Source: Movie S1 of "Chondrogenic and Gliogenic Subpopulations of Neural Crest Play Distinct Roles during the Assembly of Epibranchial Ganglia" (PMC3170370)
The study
EB sensory ganglia form from placode-derived neuroblasts and neural crest-derived glial precursors. The authors use live imaging, mutants, a morphant and cell transplants to ask what different neural crest populations do in building these ganglia.

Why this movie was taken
It is part of the basic description of a wildtype embryo. TgBAC(neuroD:EGFP)nl1 marks developing cranial ganglia in green. The embryo was also injected with Kaede mRNA; Kaede was photoconverted to red with a 405 nm laser in a chosen region containing premigratory neural crest, labelled r6 (rhombomere 6; the caption says "somite 6"). Unconverted Kaede is also green, so it probably adds to the diffuse green. Single panel of confocal projections, about 7.8 min apart, clock 16.00 to 30.13 h post-fertilization. Scale bar 100 µm. Labels: OP, otic placode; OV, otic vesicle; gV, trigeminal; gAll, anterior lateral line; gVIII, statoacoustic; gPll, posterior lateral line; gX, vagal ganglion; prim, posterior lateral line primordium.

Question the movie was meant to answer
Where and when do the red-labelled cells move, and how does this relate in space and time to the forming ganglia?

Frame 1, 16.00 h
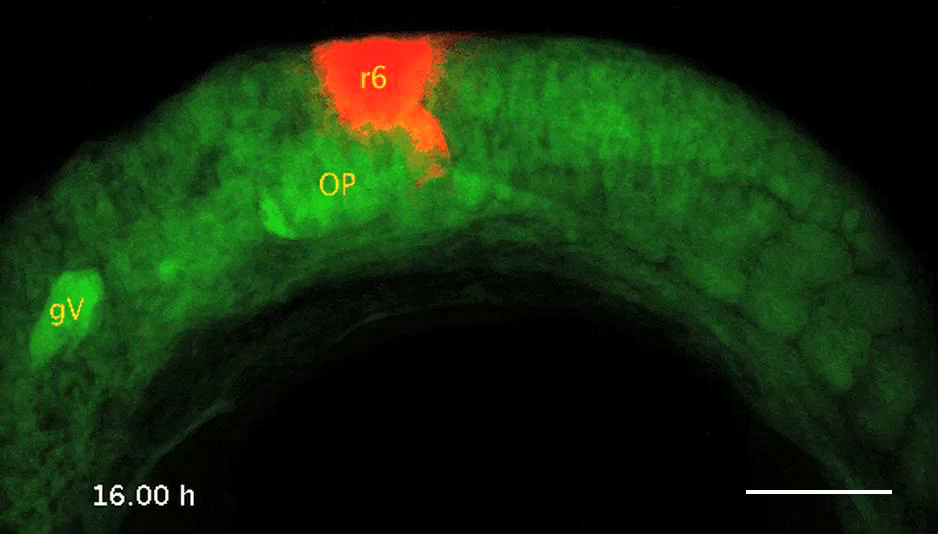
Two cell sources that build the sensory ganglia of the zebrafish hindbrain region are being followed together. Placodes, thickened patches of head ectoderm, release neuroblasts that become sensory neurons, and neuroD:EGFP reports cells entering that neuronal programme. Neural crest arises at the dorsal neural tube, leaves the epithelium and migrates ventrally in streams; in cranial ganglia generally it supplies the glia. The otic placode stands in the path of hindbrain crest, which in other vertebrate work passes in front of or behind it. Photoconverted Kaede stays in the converted cells and their progeny, so it can show whether r6-level crest reaches the ganglion sites before, with or after the neurons.

At 16 h neurogenesis has begun anteriorly: the trigeminal ganglion is already a compact neuroD-positive cluster, and a small bright group sits at the otic placode's anteroventral edge, probably early neuroblasts of a neighbouring ganglion. Behind the placode there is only a dim, diffuse patch, perhaps posterior placode tissue or unconverted Kaede, and no vagal cluster is distinct. Most converted cells remain in the dorsal hindbrain, but a tongue about 45 µm long reaches down the otic placode's posterior edge to just in front of that patch, probably crest already leaving, although conversion may simply have included that spot. The block must also contain neural tube cells, so only cells that leave it can be candidate crest.

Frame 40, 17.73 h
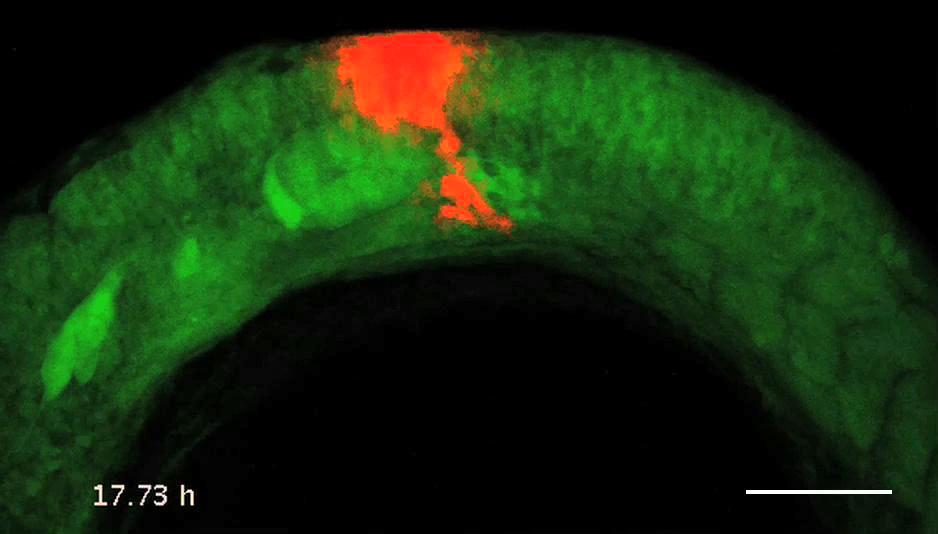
Crest cells are now migrating out of the r6-level hindbrain. The converted tongue has become a stream behind the otic placode, its tip about 35 µm further ventral and joined to the dorsal block by a narrow chain, so it was not simply a misplaced patch of conversion. The front moves down fastest in the first 50 minutes, then slows as its cells fan out and some turn posteriorly. Its ragged, changing processes suit mesenchymal cells crawling through matrix. The placode probably acts as a barrier, since none are seen crossing its face.

The otic placode meanwhile gains a sharper outline, probably as its epithelium condenses toward a vesicle. The trigeminal ganglion lengthens and lobulates, and the small neuroD-positive group behind it brightens. Just behind the stream the dim patch present at 16 h brightens and opens into separate strands and cells from about 17.1 h, so it is becoming a loose cluster: posterior placodal neuroblasts, or unconverted crest. No distinct vagal ganglion is visible, so this crest has reached the postotic region before one forms.

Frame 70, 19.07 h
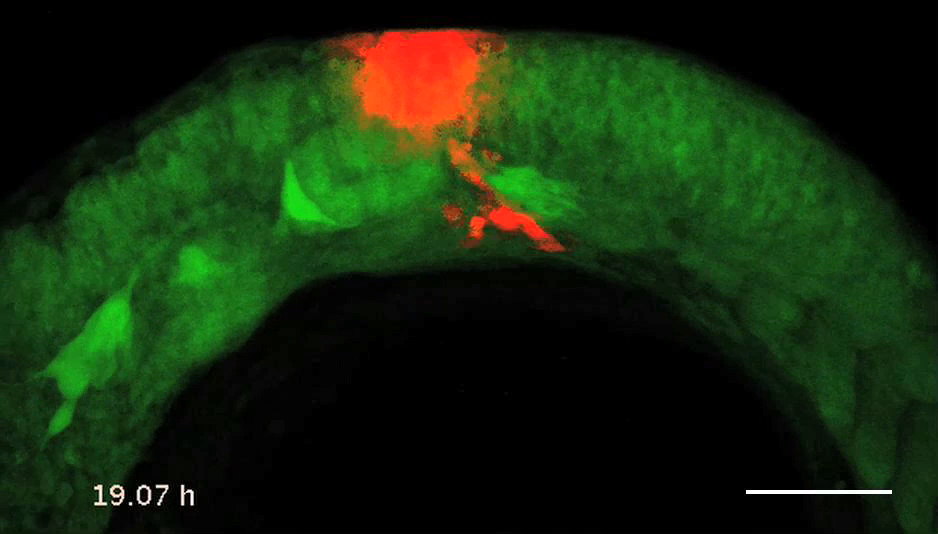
The r6-level crest cells have turned from mainly ventral to posterior migration, and they now run beneath a ganglion that is forming behind the ear. The stream's front draws out into an elongated string of cells and gains roughly 20 to 25 µm on the otic placode, after allowing for tissue drift. A few cells stay behind under the placode's posterior end. The chain back to the hindbrain thins at its top, but converted cells still string along it, so emigration may be continuing.

The loose postotic cluster beside the stream brightens, compacts and sends fine processes posteriorly. This favours placode-derived neurons switching on neuroD, probably the early posterior lateral line ganglion, over unconverted crest. Crest is therefore alongside this ganglion as it assembles, though contact alone does not show that these cells become its glia.

Farther forward, the group at the otic placode's anteroventral edge sharpens into a wedge, probably as neuroblasts gather there. Inside the placode a dark crescent sharpens between about 18.3 and 18.7 h, probably the first lumen. The trigeminal ganglion extends tapered processes at both ends, which could be early axons.

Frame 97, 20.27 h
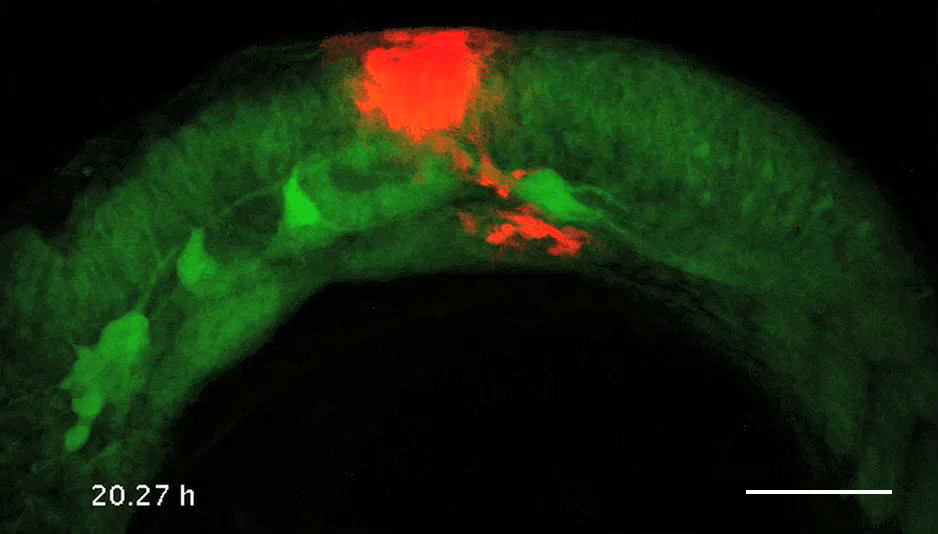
The sensory ganglia are now beginning to wire up. The trigeminal ganglion's posterior process lengthens into a thin strand, supporting the earlier axon reading; by about 19.6 h it reaches toward the wedge beside the ear, probably statoacoustic. From about 19.7 h the smaller group between them, probably the anterior lateral line ganglion, sends a dorsal process to meet it. These are probably central axons gathering into a shared hindbrain tract, although GFP filling existing axons could exaggerate their speed.

Behind the ear, the presumed posterior lateral line ganglion becomes compact and shifts some 20 µm backward relative to the converted hindbrain. Its posterior fibres, probably peripheral axons, lengthen toward a diffuse, faintly labelled mass that becomes distinct by about 20.3 h and is probably the lateral line primordium. The dark slit in the otic placode widens into a clear lumen, so the placode is becoming a vesicle.

The r6-level crest divides: one group spreads beneath this ganglion, another abuts its anterior end, and both advance little beyond it. The latter could include future glia, and it remains linked to the hindbrain. No distinct vagal ganglion is visible.

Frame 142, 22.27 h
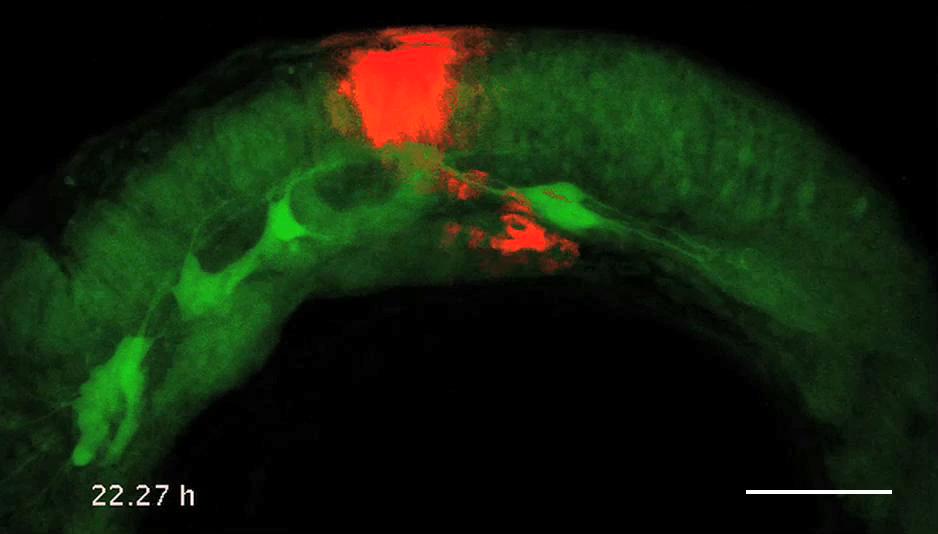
The posterior lateral line ganglion is now wiring in both directions. From about 20.7 h a thin neuroD-positive strand runs from its anterior end to the hindbrain behind the otic vesicle, probably its central root. Posterior fibres sharpen and can be followed about 100 µm beyond the ganglion, into a broad, faintly labelled mass, probably the lateral line primordium. The mass consolidates and its front moves away by very roughly 40 µm, mostly after 21.5 h, so axons and primordium set out together; in other zebrafish work the nerve develops in close contact with the primordium [PMC4249873].

The central strand lies in the corridor already occupied by r6-level crest, so crest was there before the visible axons. Upper crest cells become separate bodies along it, and from about 21.3 to 22.3 h a slender converted streak lies across the anterior part of the ganglion itself. It may be a crest cell entering or one merely above or below, and glial fate is not shown. The lower group advances little, and crest bridges to it beneath the ganglion's anterior end. No vagal ganglion is distinct.

Anteriorly, a neuroD-positive band joins the presumed anterior lateral line and statoacoustic ganglia, while fibres arch over the vesicle, whose lumen widens, probably through fluid accumulation. The trigeminal ganglion splits into two peripheral lobes.

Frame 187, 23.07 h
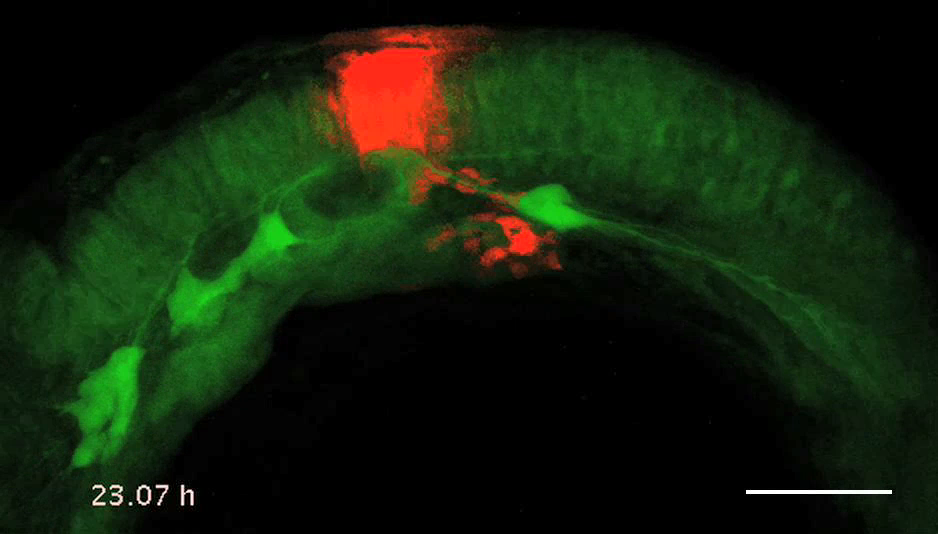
The posterior lateral line ganglion's peripheral nerve and the primordium are moving away from it together, while r6-level crest lines its central root. The visible axons run from about 110 to 210 µm beyond the ganglion in 48 minutes. The added label confirms the faint mass at their tips as the primordium; its front advances only about 55 to 60 µm, near 70 µm/h. The apparent burst of axon growth is therefore partly axons extending through the primordium, or becoming visible inside it as its own signal fades. The labels also confirm the proposed lateral line, statoacoustic and trigeminal identities.

The converted streak over the ganglion is gone by about 22.7 h. Upper crest cells elongate and string out along the root until they form a nearly continuous file from hindbrain to ganglion. This suits future glia following axons, though it could be a shared corridor, and no glial marker is shown. Converted cells behind the otic vesicle brighten by 22.8 h and complete the file's upper end, perhaps as late emigrants.

The lower crest loosens into separate cells with little net advance. No vagal ganglion is distinct, so these cells still precede one there.

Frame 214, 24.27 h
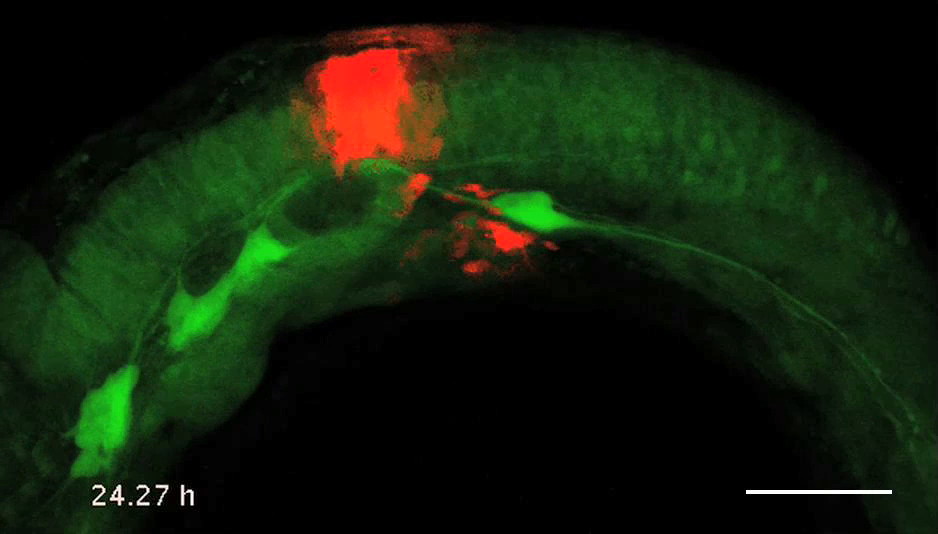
The posterior lateral line ganglion is consolidating its peripheral nerve while the axons keep growing. The leading axons run from about 210 to roughly 300 µm beyond the ganglion in 72 minutes, about 75 to 80 µm/h, close to the primordium's recent pace, as expected of growth cones carried with it; both are now near the edge of the field. Tips splay at about 23.6 h, within the faint mass of the primordium, but the loosely spread fibres behind them draw into a tighter cord, probably as followers fasciculate on pioneers. Inside the hindbrain, a faint longitudinal tract behind the otic vesicle becomes clearer, which suits central axons extending along it.

The upper crest file breaks into two groups, one at the vesicle's posterior edge and one at the ganglion's anterior end, leaving part of the root without obvious converted cells. The continuous lining was therefore transient, and stable wrapping by glia is not supported.

The lower crest closes into a compact core beneath the ganglion, while its scattered anterior cells dim, perhaps through dispersal or depth. Still no vagal ganglion is distinct. The trigeminal lobes draw together again, so their separation was temporary.

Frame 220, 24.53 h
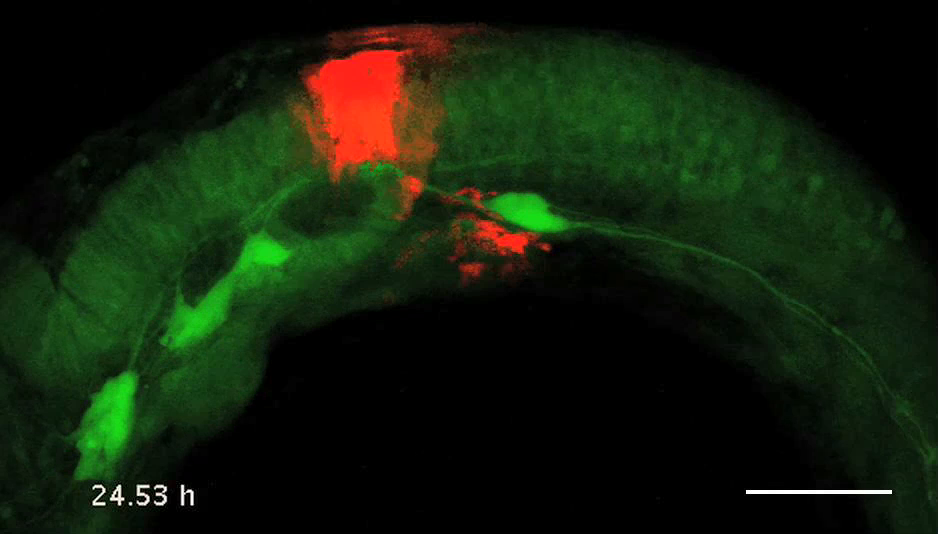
The posterior lateral line ganglion keeps extending its nerve while the r6-level crest beneath it rearranges without moving on. Over these 16 minutes the leading axons lengthen by very roughly 30 to 40 µm and reach the edge of the field, so growth past this point can no longer be measured here. Small bright swellings near the front could be growth cones or axon varicosities, while the nerve behind them remains a tight cord.

The lower crest's compact core opens into a looser oblique band, mainly by 24.53 h, with little net advance. Its compaction was therefore brief, which suits mesenchymal cells that repeatedly change contacts, rather than a settled ganglion precursor. The upper cells stay close to the ganglion's anterior end and look more closely applied to its central root. That fits possible glial precursors, but contact does not establish their fate. The group behind the otic vesicle stays in place, and no vagal ganglion is distinct.

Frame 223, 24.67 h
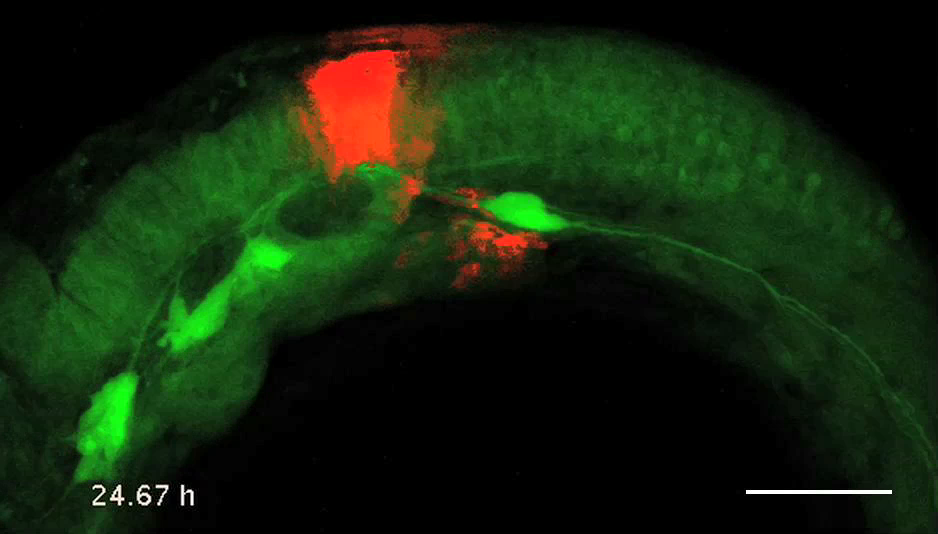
The system barely advances over these 8 minutes. All ganglia and the surrounding neural tissue brighten together, by about a fifth in the neural tube, so this is probably an imaging change and not rising neuroD expression. It also makes the anterior lateral line ganglion look rearranged: its dorsal lobe, which leads into the fibre running toward the hindbrain, and the small rounded bodies at its anterior tip stand out more, but both were already there at 24.53 h. They could be neurons loosely attached to the ganglion, early processes or cell fragments.

The lower r6-level crest keeps its place beneath the posterior lateral line ganglion, changing only its cell outlines, while the upper cells remain along the central root. Crest thus stays associated with this ganglion without visibly joining it. The swellings on the distal nerve are no longer distinct, which does not settle whether they were growth cones or varicosities. No vagal ganglion is distinct.

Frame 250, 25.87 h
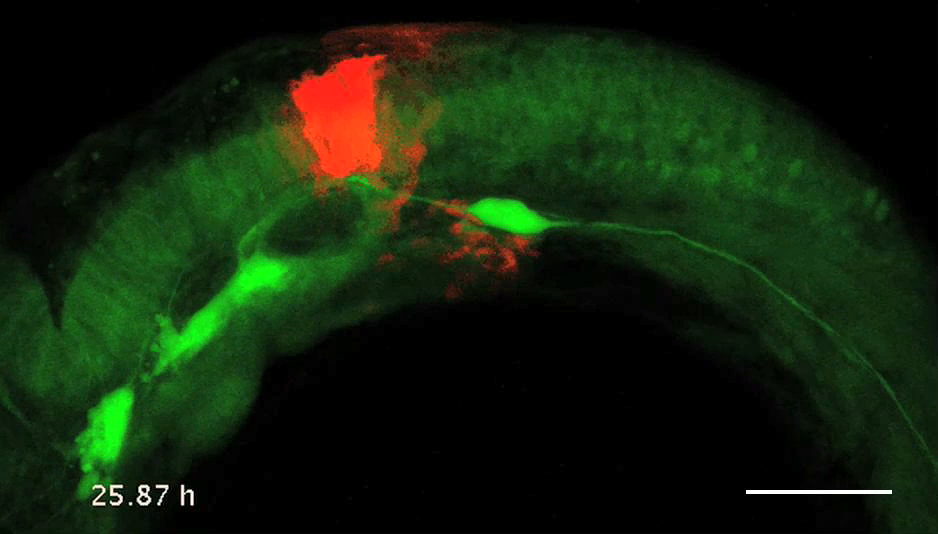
The posterior lateral line ganglion is consolidating, while the r6-level crest beneath it disperses locally without moving on. The ganglion becomes a smoother, slightly slimmer spindle, and distal axons that ran as separate strands at 24.67 h draw into one fine cord, as expected if followers fasciculate.

The lower crest loses its bright core gradually, becoming a looser mesh of separate cells that keeps pace with the ganglion through tissue drift. Its dimming could reflect spreading, depth, or bleaching and dilution of converted Kaede. Among its uppermost cells a small patch without converted signal comes to lie against the ganglion's anteroventral margin by about 25.6 h: perhaps an early neuroD-positive neuroblast, or crest holding unconverted Kaede. The upper crest first gathers at the ganglion's anterior end, then by 25.87 h stretches again along the central root. This repeated return fits possible glial precursors, but sheath formation and fate remain unshown. A dim converted strand also runs from the hindbrain block's rear flank to the vesicle's posterior edge, perhaps late crest leaving or superficial cells.

The anterior lateral line ganglion's dorsal lobe thins to a short process. Small rounded neuroD-positive bodies lie at its anterior tip and along the trigeminal ganglion, perhaps loosely attached neuroblasts or cell debris. No vagal ganglion is distinct.

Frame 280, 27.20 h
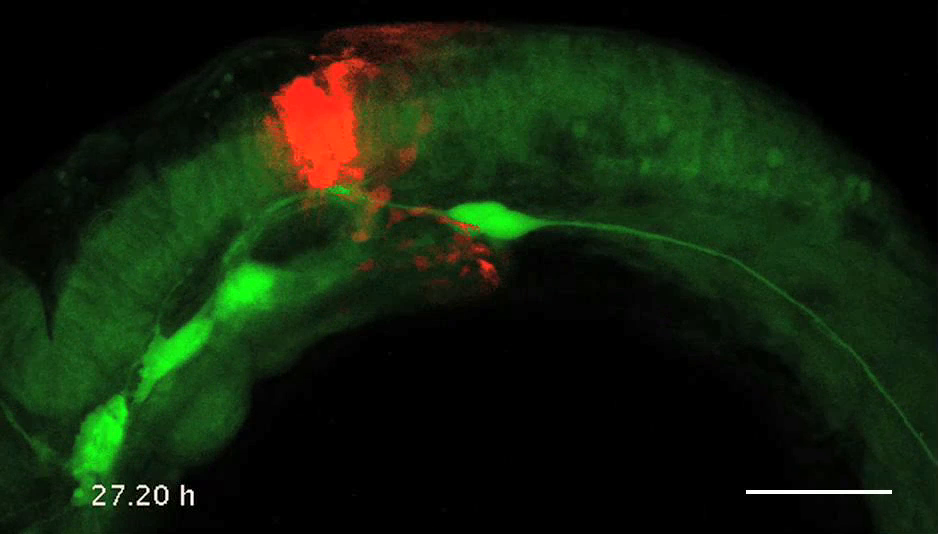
The r6-level crest re-forms a file along the posterior lateral line ganglion's central root. Upper crest cells break into short pieces near 26.5 h, then stretch along the root from the group behind the otic vesicle, and some converted signal overlaps the ganglion's anteroventral margin from about 26.9 h. This repeats the overlap seen around 21.3 to 22.3 h, on the opposite side of the ganglion, but projection could superimpose separate depths, and glial fate remains unshown.

The lower crest thins into discrete cells and now lags the ganglion's posterior end slightly. The unconverted patch against the ganglion flattens into streaks around 26.0 to 26.5 h and then merges with the ganglion's outline. It could be neuroblasts joining, fine fibres, or crest with unconverted Kaede, but no vagal ganglion is distinct.

Anteriorly, the band joining the anterior lateral line and statoacoustic ganglia dims modestly at its middle by 27.20 h, perhaps as neuronal bodies sort toward each ganglion, though they stay joined. The fibres arching over the otic vesicle stand out more, as expected if more central axons join this tract. Fewer small bodies remain at the anterior lateral line ganglion's tip.

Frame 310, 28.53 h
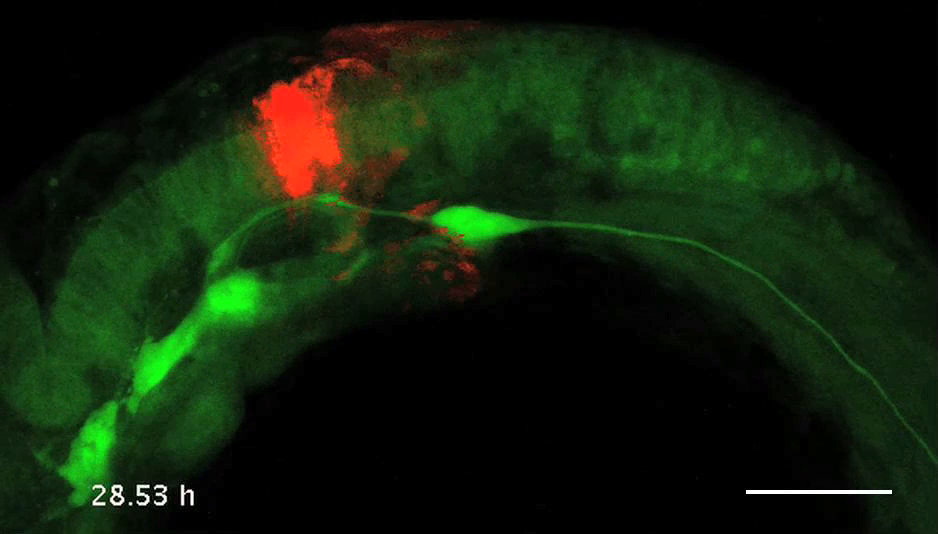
The first faint sign of a separate neuronal group appears beneath the posterior lateral line ganglion, while the r6-level crest keeps reshuffling around it. From about 28.0 h a dim band free of converted signal tapers from under the ganglion's anterior half toward the otic vesicle, just above the lower crest. It may be early vagal neuroblasts, or fibres or unconverted Kaede, and it is too weak to call a ganglion.

Crest cells on the central root shorten into separate pieces by 27.6 h and gather against the ganglion's anteroventral margin near 27.9 h. By 28.53 h they lie on both sides of the root where it enters. This repeated contact suits glial precursors sampling axons, but without a stable sheath it does not establish fate. The lower crest loses its brightest posterior cells and rounds into a dim, loose cluster from about 28.3 h, with no net advance.

A short neuroD-positive streak emerges at the otic vesicle's posteroventral edge by 28.27 h, perhaps statoacoustic cells or fibres. The fibres arching over the vesicle strengthen, probably as central axons are added. The anterior lateral line and statoacoustic ganglia stay joined by a narrow waist.

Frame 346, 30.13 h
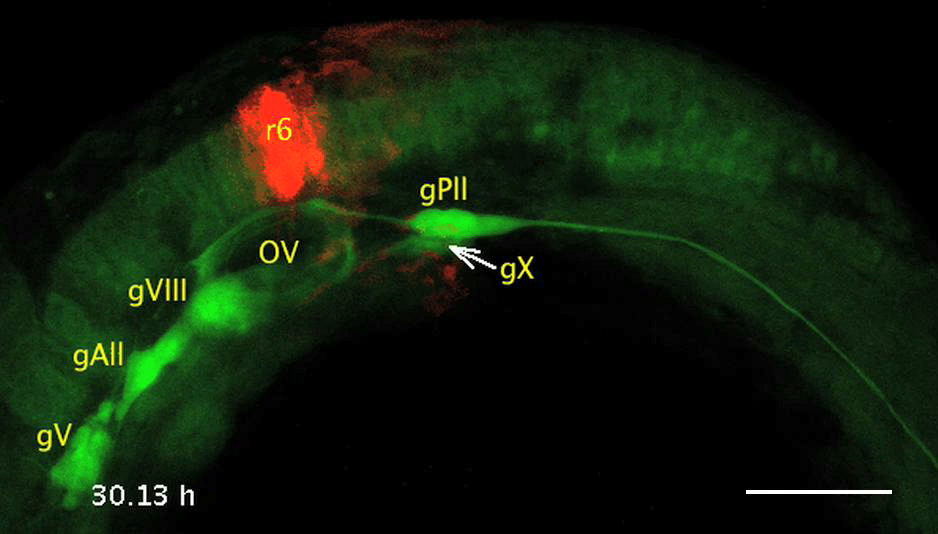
The vagal ganglion is now forming where r6-level crest already waits. The faint band beneath the posterior lateral line ganglion's anterior half gains a neuroD-positive bulge at about 29.1 h, which is clear by 29.3 h and by 29.9 h forms a wedge tapering toward the otic vesicle; the label identifies it as gX. Its weak signal suits epibranchial placode neuroblasts newly switching on neuroD and gathering. In an older wildtype embryo filmed in the same study, from 31 h, dim cells near the vagal placode brighten and move up into a ganglion of this shape. Cells shifting out from behind the brighter ganglion could also contribute here.

Lower crest lies directly ventral to the wedge, and some converted signal crosses the boundary between the two ganglia. Crest reached this area roughly nine hours before gX became distinct, so it could guide or support assembly and later supply glia, but this movie tests neither. In chick and mouse, crest forms corridors for migrating placodal neuroblasts [PMC3866233]. The lower crest meanwhile loosens, and only sparse cells remain on the central root.

The streak now curves up along the otic vesicle's posterior edge. It is probably statoacoustic neurons or their fibres, since that ganglion also develops a posterior lobe [PMC10651105].

